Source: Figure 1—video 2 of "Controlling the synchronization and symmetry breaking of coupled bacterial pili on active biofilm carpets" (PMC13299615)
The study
The authors grow biofilms of the bacterium Pseudomonas nitroreducens on nutrient-poor NGM agar plates, film their surfaces over time, and combine imaging, mutants of related strains and numerical models to study how the surface behaves and what role pili (retractable surface filaments) play.

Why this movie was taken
It is part of the basic description of the biofilm, here a colony with circular symmetry; the margin of a second colony is visible at the top. There is no fluorescent marker. The paper uses oblique or polarized illumination, which is sensitive to surface topography: slopes look dark or bright depending on how they face the light, so the same relief can look different on opposite sides of the colony. Which of the two was used here is not stated. The paper calls the irregular outgrowths at a colony's leading edge fingers. Images in the study were generally taken every 10 s; the interval for this file, the colony's age and the total duration are not stated. No clock or scale bar is printed, and some frames are repeats.

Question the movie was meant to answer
Does the surface of a circular biofilm change over time, and if so, where and in what spatial pattern?

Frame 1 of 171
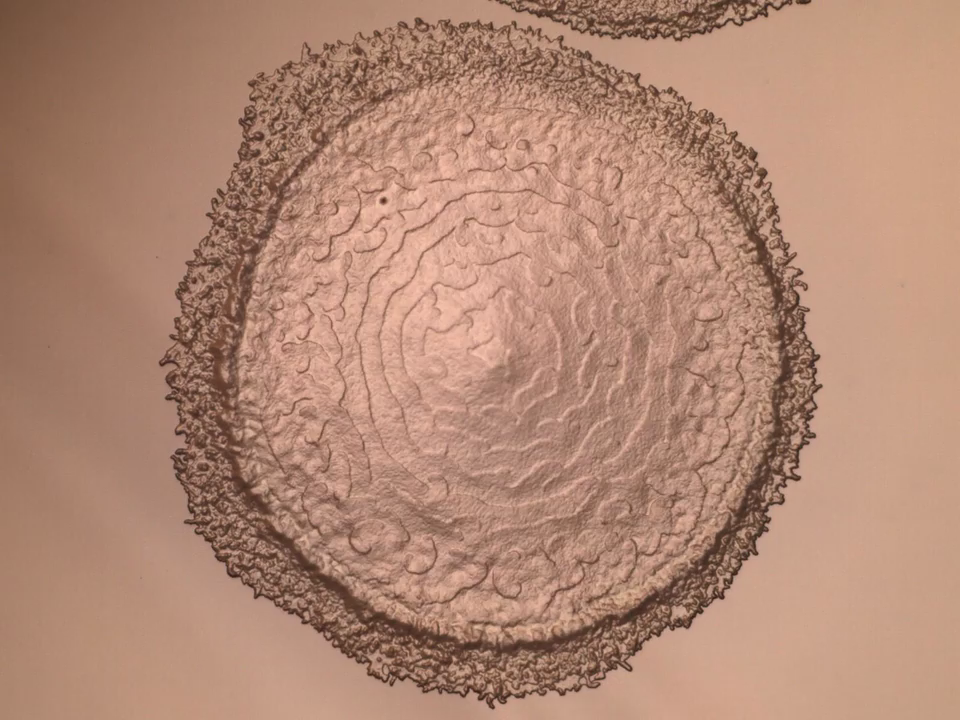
This biofilm is a packed community of *Pseudomonas nitroreducens* cells, probably held together by secreted matrix, feeding from the nutrient-poor agar beneath and meeting air above. Growth thickens and widens such a colony. In other pseudomonads, type IV pili extend, grip a surface or a neighbouring cell and retract, pulling cells along; many cells pulling together could deform the surface. The movie asks whether this relief is a fixed record of growth or is continually remade by the cells.

The colony is already mature and zoned. A broad, gently peaked interior ends at a steep shoulder, and outside it a rough, apparently thinner apron advances over the agar as irregular fingers, close to a second colony's margin. Around the peak, the surface carries long, narrow, roughly concentric steps or ridges, spaced fairly regularly; their contrast flips from dark to bright across the peak, as expected of one relief lit from one side. Nearer the shoulder these lines give way to short, broken arcs and hooks, some curling at free ends.

One frame cannot separate static wrinkles, buckled by growth under compression, from travelling fronts. The open, curled ends resemble broken waves in excitable media, but that is a guess until the lines are seen to move.

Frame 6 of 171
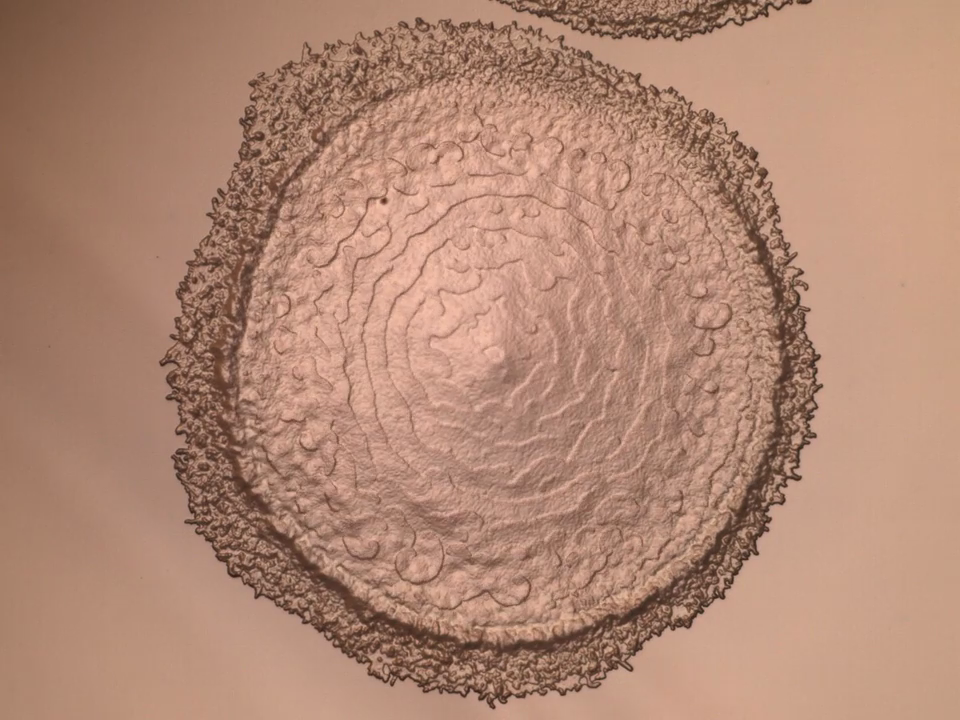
The surface relief is being remade, so static buckling from growth no longer explains it. In the sector facing away from the second colony, near the shoulder, an open hook widens step by step into an almost complete ring, while a neighbouring arc also broadens. Other arcs and small loops appear or change shape around the same outer belt. Meanwhile the fingers and the dark speck on the surface stay in place. This favours travelling fronts, in which each patch of cells deforms briefly just before the next, over wholesale flow of the biofilm.

The long concentric lines travel as well, and they travel inward: each contour draws in toward the apex by about a quarter of the spacing between lines, and the innermost one closes down around the peak. The interior is therefore crossed by long fronts converging on the centre, while the outer belt makes short, curling ones.

An expanding ring suggests local activity spreading from cell to cell. Coordinated pilus retraction could supply the force, but nothing here shows pili; spreading surface liquid remains an alternative.

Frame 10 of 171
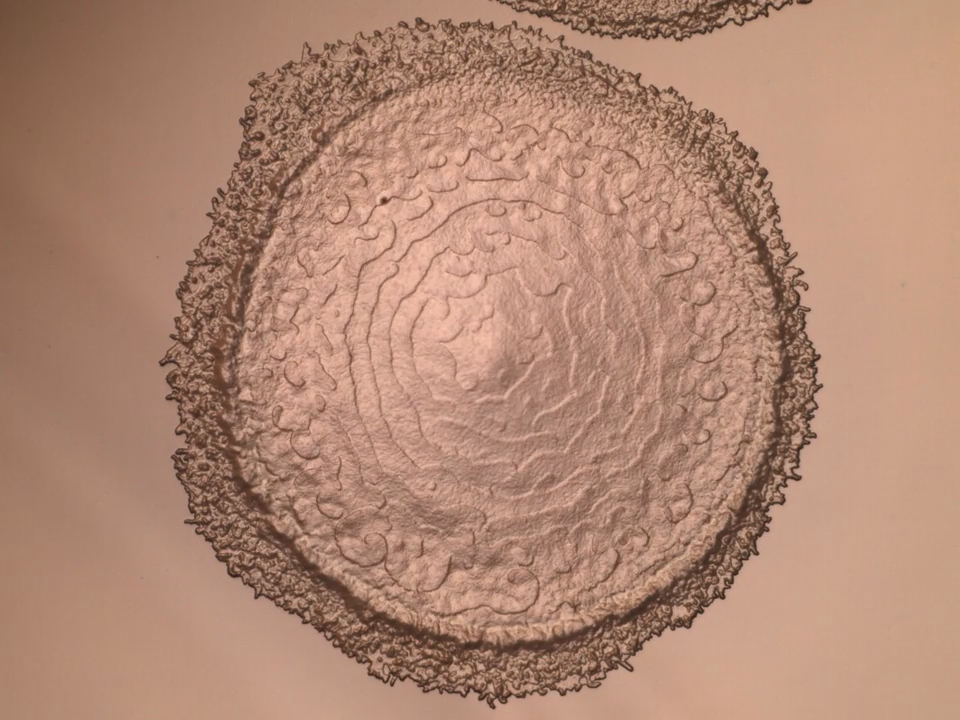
The biofilm's outer belt now behaves more like an excitable or self-oscillating medium, in which a broken front curls around its free end. In the sector facing away from the second colony, near the shoulder, the small hook winds into a larger spiral with a curled inner tip and a long sweeping outer arm. The neighbouring near-ring does not close; it opens into a broader, scalloped arc, while small hooks farther round the belt lengthen and curl.

This winding probably occurs because cells just behind a front cannot respond again at once, so the front's end turns around them. A passively spreading film of liquid would not readily produce such spirals, though moisture could still take part.

In the interior, the long fronts keep contracting toward the apex, and the innermost contour pulls in around the peak and breaks up there. A short new arc appears beside the apex, inside the innermost long line, so small local sources probably exist near the centre too, although the prevailing traffic is inward. The fingers and the surface speck stay put, so the pattern travels without wholesale transport of the biofilm.

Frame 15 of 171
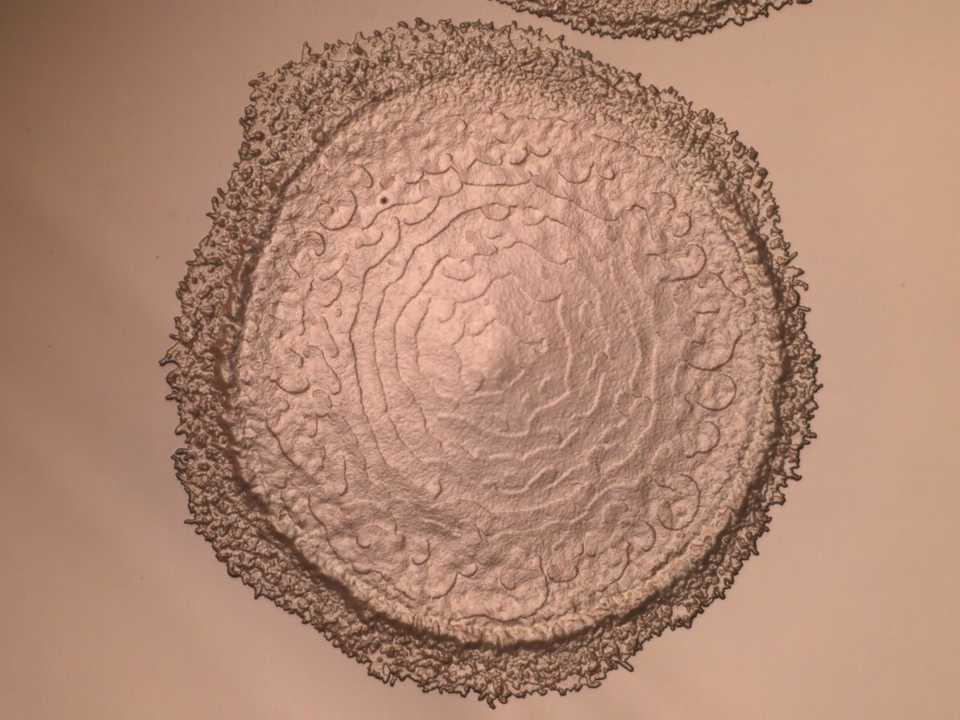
The outer belt's free ends outlive the fronts they send out. In the sector facing away from the second colony, the spiral's large arm sweeps toward the shoulder and thins there, while its curled inner end stays at the same site and now stands as a fresh small hook. The spiral therefore does not come apart; it has probably gone through part of a turn, its inner end starting the next front as the old arm leaves. Meanwhile the flank facing away from the surface speck gains a row of curls and near-closed loops just inside the shoulder, and a small hook on the speck's side widens and curls.

The outgoing arm probably fades because cells near the shoulder respond less readily or because the surface steepens there; the frames show only the fading.

In the interior, the long lines stay mostly continuous and similarly spaced as they move on inward by about another quarter of their spacing. This suggests a medium that carries fronts smoothly, so the broken belt and the orderly interior are two zones of one active surface. The fingers hold their places, so cells at the colony edge are not advancing noticeably on this timescale.

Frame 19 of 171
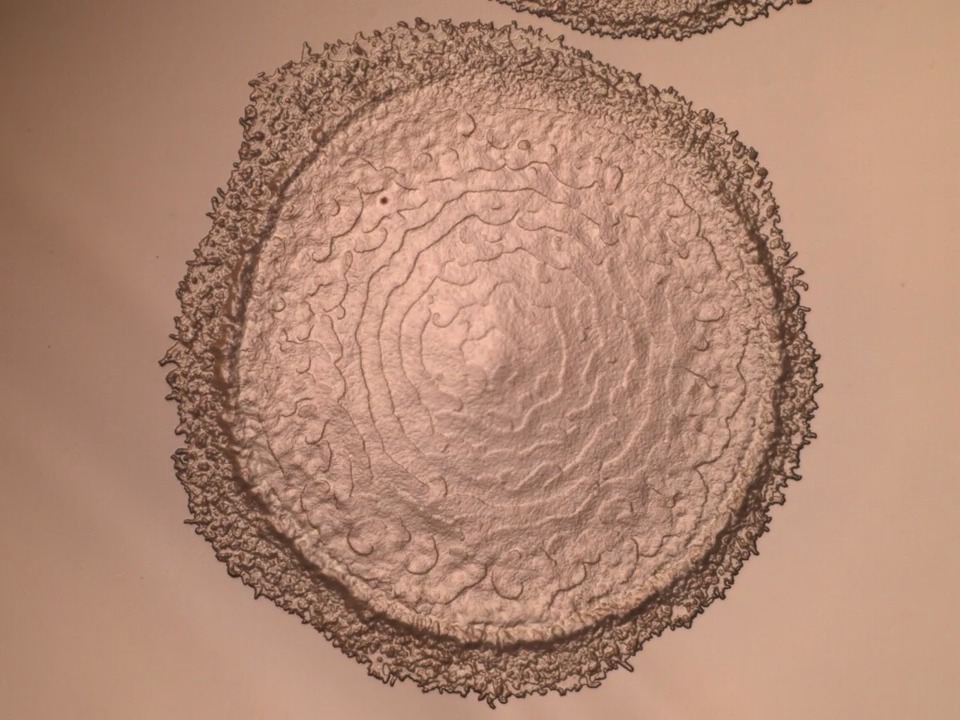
Neighbouring fronts on the flank facing away from the surface speck now merge, giving the clearest sign so far of what happens when they meet. The near-closed loops there first widen, then their outer sides join into a scalloped line, which smooths into one long front just inside the shoulder. Most of their inner sides disappear.

This fits waves in a medium that needs time to recover: where two fronts touch, each probably runs into cells that have just responded, so the touching parts cancel while the free outer parts continue as one. The joined front moves outward toward the shoulder, opposite to the interior fronts, which keep closing in on the apex. Activity therefore leaves the belt in both directions, and does so faster on the outer side.

The inner zone is not perfectly uniform: a small curled end forms beside the apex, so fronts can break there too. Meanwhile, new hooks widen in the belt facing away from the second colony. The fingers hold still to the eye, so these cycles run much faster than colony expansion. What drives the deformation, pili or fluid, remains unseen.

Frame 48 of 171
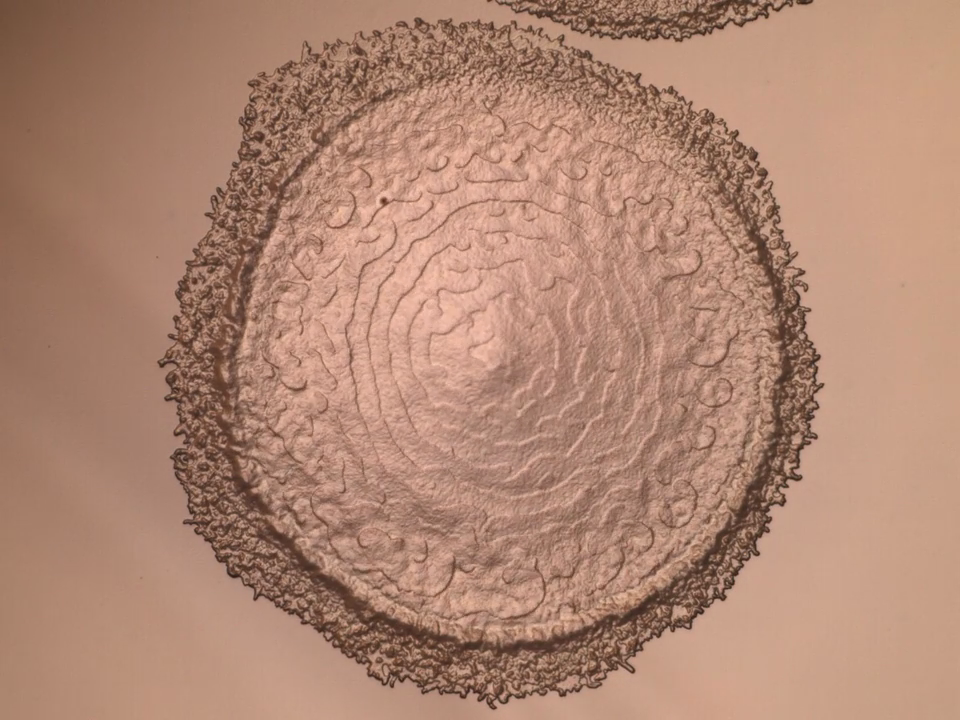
The outer belt works as a ring of persistent pacemakers, with small rotating centres that hold their places and emit front after front. On the flank facing away from the surface speck, short hooks curl into loops, widen, join their neighbours and leave as a scalloped front near the shoulder. New hooks then appear at almost the same sites, and a nearly identical row of loops returns about 18 frames later. Since every third frame is a repeat, that is 12 distinct images. Hooks in the sector facing away from the second colony recur on the same schedule.

Free ends of opposite handedness are about equally common around the belt, so each site probably holds a pair whose arms meet and shed a ring, while the ends survive inside to start the next. Cell recovery time probably sets the rhythm.

The interior also repeats, but more slowly. Long fronts keep running inward, and the relief at the apex returns nearly unchanged only after about 23 frames, or 15 images. The centre is therefore not locked one-to-one to the belt. The colony's edge creeps outward by only about 0.2% of its radius here, so these repeated deformations bring little spreading.

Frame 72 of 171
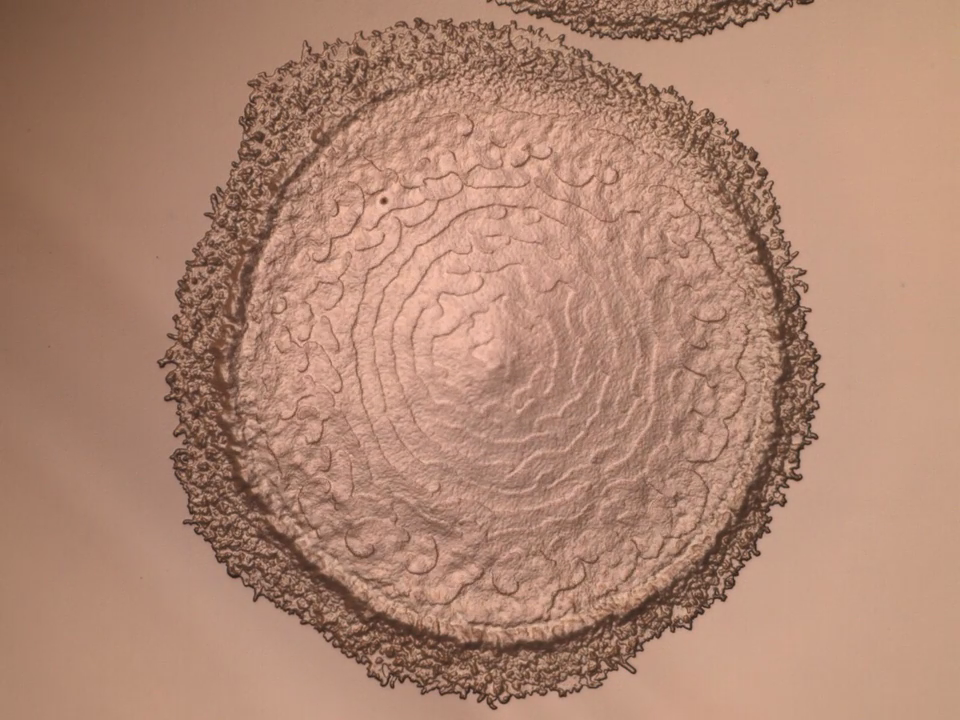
The outer belt keeps its state: the same centres keep turning, still at about one cycle per 18 frames. Beside the shoulder on the flank facing away from the surface speck, one site goes from a small hook to a widening near-closed ring, then joins its neighbours in a scalloped outward front, leaving curled pieces inside. That ring stands where the previous one stood, and the loops beside it return in nearly the same stages at frame 66, so neighbouring sites keep their relative timing.

This strengthens the pacemaker reading. In aggregating Dictyostelium, the rotation rate of spiral waves rises as cells become more excitable (PMC10027319). Here, many small centres coexist, probably because cells around the belt recover at similar rates, so none can take over the rest.

The interior's long fronts still run inward in every sector and end around the apex, whose relief returns after about 22 frames instead of 18. Cells thus repeat more slowly toward the centre, perhaps because the biofilm is thicker or less well supplied there. The colony edge creeps only slightly. The force behind the deformation remains unseen, but its regular repetition suggests that cells reset fully each cycle.

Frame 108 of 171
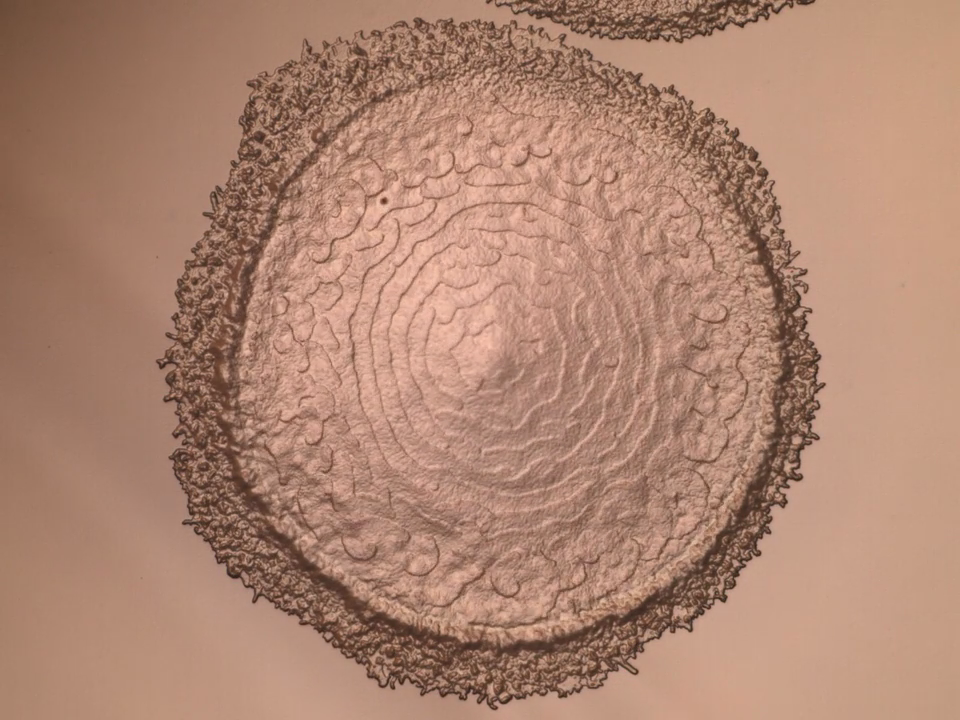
The outer belt keeps its rhythm: two more cycles have passed, and its centres return to almost the same places and stages. On the flank facing away from the surface speck, neighbouring sites do not fire together. Two sites widen into large loops first, and the site lying between them reaches its widest about three frames later, before all merge into a scalloped front and leave hooks to begin again. In the sector facing away from the second colony, hooks repeat the same widening and outward departure.

This fixed stagger shows that centres hold their relative timing, but the timing does not sweep from one neighbour to the next. Each centre therefore probably sustains its own rotation, with coupling acting where fronts meet.

The interior runs on a longer cycle. After two belt cycles, the apex has gone through only about one and a half, so its relief is now near the opposite stage. Because more fronts enter the interior than reach the centre, the inward-moving lines pack closer and travel more slowly. Thicker or more nutrient-starved cells there might simply cycle at a lower rate, which is a guess. The colony edge again advances only slightly.

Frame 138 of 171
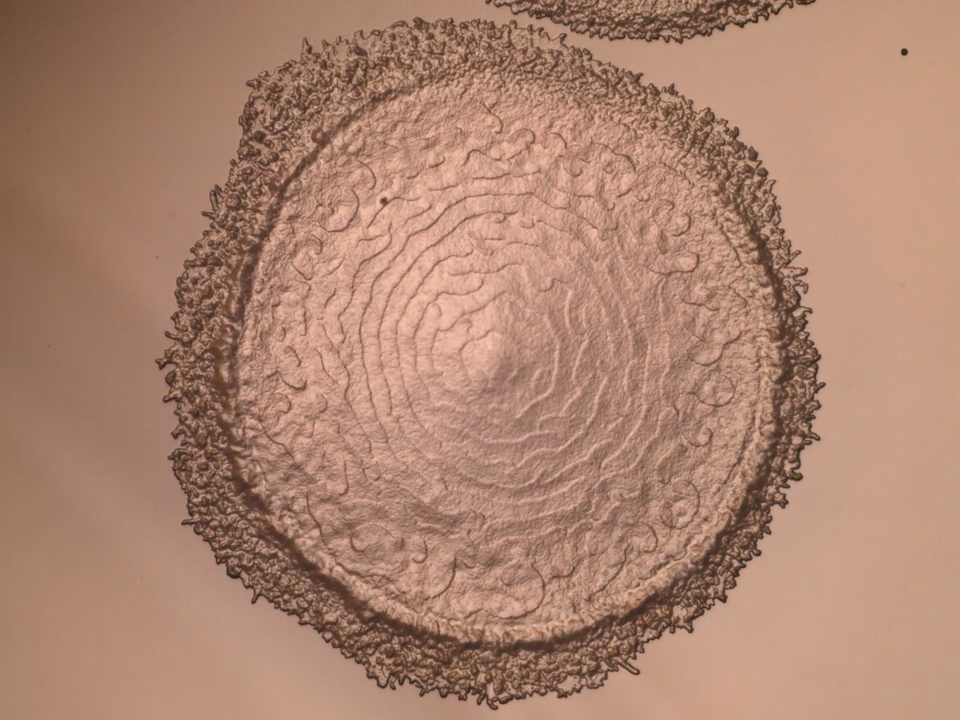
The outer belt's oscillator is still running on its established rhythm, but separate parts of it are out of step. Along the flank facing away from the surface speck, small hooks curl into loops, widen and join a scalloped outward front, then return as near-identical loops about 18 frames later. In the sector facing away from the second colony, a double arc is already broad while the flank loops are still small curls. Around the whole belt, the moments when fronts leave are spread over the full cycle.

This argues against one colony-wide trigger, such as a humidity or temperature swing, because that should drive all sites together. The timing probably lies in local cells, linked through their neighbours. If distinct images are about 10 s apart, which is not stated, a belt cycle lasts roughly 2 minutes, probably too fast for repeated gene switching and more compatible with mechanical activity such as pilus retraction.

The interior fronts keep running inward, and the apex repeats faithfully on its own slower cycle of about 24 frames. Along the edge the fingers creep and change shape slightly, far more slowly than the fronts travel.

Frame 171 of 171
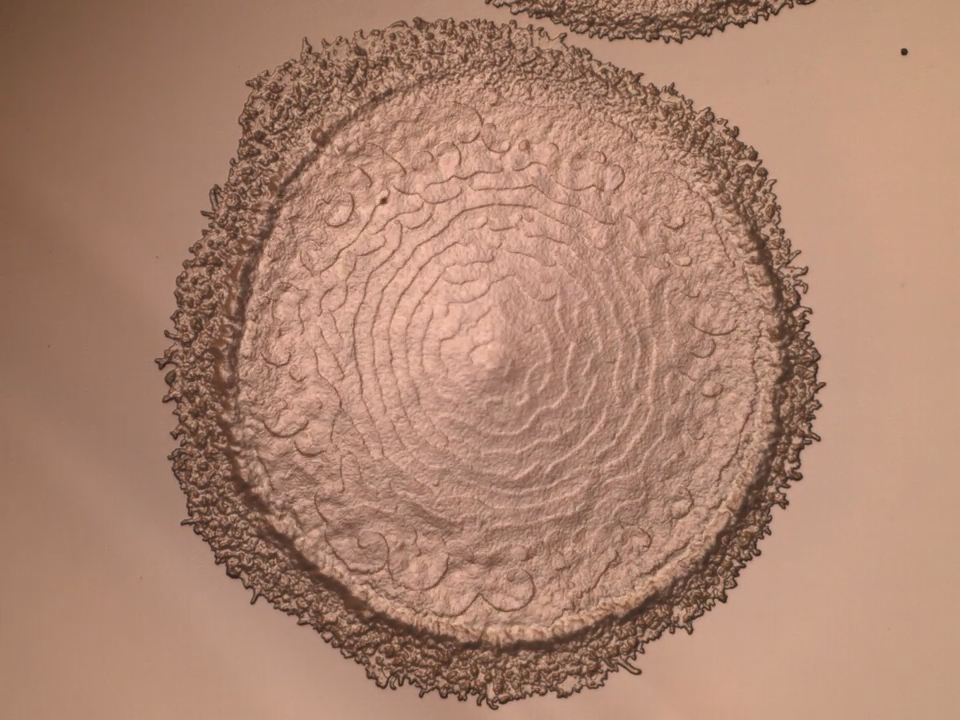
The biofilm ends the movie with its outer belt still cycling, while fronts continue to run through the interior toward the centre. On the flank facing away from the surface speck, hooks widen into loops, meet and leave outward as a scalloped front, and small hooks then stand again at the same sites. The double arc in the sector facing away from the second colony also returns. The cycle is slightly longer than at the start, nearer 18.5 frames than 17.5.

The apex, too, returns to the same relief, but after about 24 frames, and short curled lines lie beside it within the long concentric ones. Those inward-moving lines are now more closely packed than at the start, as expected if the belt launches fronts faster than the centre receives them.

The surface therefore changes continuously, with anchored, mostly short spirals in the belt and long fronts converging inside it. Over the whole movie the fingers lengthen and reshape and the colony radius grows by about 0.7%, so spreading continues, far more slowly than the waves. Coordinated pilus retraction remains a plausible force, but this movie cannot identify it; mutants lacking pili could test it.

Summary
The biofilm surface carries self-sustained travelling waves: patches of cells deform briefly, one after another, then recover. In an outer belt, about three quarters of the way from the apex to the shoulder, broken fronts curl around free ends that stay near fixed sites, and each turn sheds another front. The belt repeats about every 18 frames. Every third frame is a repeat, so that is 12 distinct images, about 2 minutes if images are 10 s apart.

Fronts leave the belt in both directions. One set runs outward and fades at the shoulder. The other runs inward, in every sector, at roughly half the outward speed, and converges on the apex. The interior is not driven one-to-one: the cycle lengthens smoothly inward, from 12 images in the belt to about 16 at the apex.

The surface speck stays put, so activity travels without wholesale flow. The apron shows no comparable fronts, but its edge creeps outward, adding about 0.7% to the colony radius. Pilus retraction is a plausible motor, but unseen.

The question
Yes, the surface changes continuously, and the movie answers this clearly. Change is concentrated inside the shoulder. The outer belt carries many anchored spirals and loops of both handednesses, out of step around the colony; the interior carries long, nested, roughly concentric fronts moving inward, with a few anchored curls among them and near the apex. Frames 1–19 show hooks winding, widening and merging over about one belt cycle, and frames 48 and 66 show the belt returning to nearly the same state. The apex returns to its state after about 22–24 frames, as between frames 48 and 70.

The answer is partial for mechanism. These frames cannot show what moves the cells, nor whether each cell cycles by itself or only when its neighbour triggers it.

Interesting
1. The cycle is fastest in the belt and slower toward the apex, so fronts run from fast to slow regions. Cells may oscillate at a local rate set by thickness, nutrients, oxygen or moisture, with neighbours only setting the delay. Fronts that slow down over time would give a similar stretch, so I am confident in the gradient but less so in its cause. Measuring the period after isolating the centre from the belt with a cut would separate the two.

2. More fronts leave the belt than reach the apex, so interior lines accumulate: between the apex region and the belt, the count along a radius rises from about 5.6 to 7.1, the spacing shrinks by roughly 15% and the fronts slow. This cannot continue indefinitely; fronts would eventually have to break or cancel. Longer movies would show whether new free ends form.

3. The whole surface slows slightly, by about 4% between the two halves of the movie, at the belt and the apex alike. Repeated frames are evenly spaced and do not explain it. Drying, cooling or nutrient loss could; time-stamped movies under controlled humidity and temperature would test them.

4. Fronts stop near the shoulder all around the colony. Apron cells may be too sparse, thin or differently active, or the steep slope may block propagation; the cause is a guess. Profiling height and comparing pilus activity on both sides would separate these.

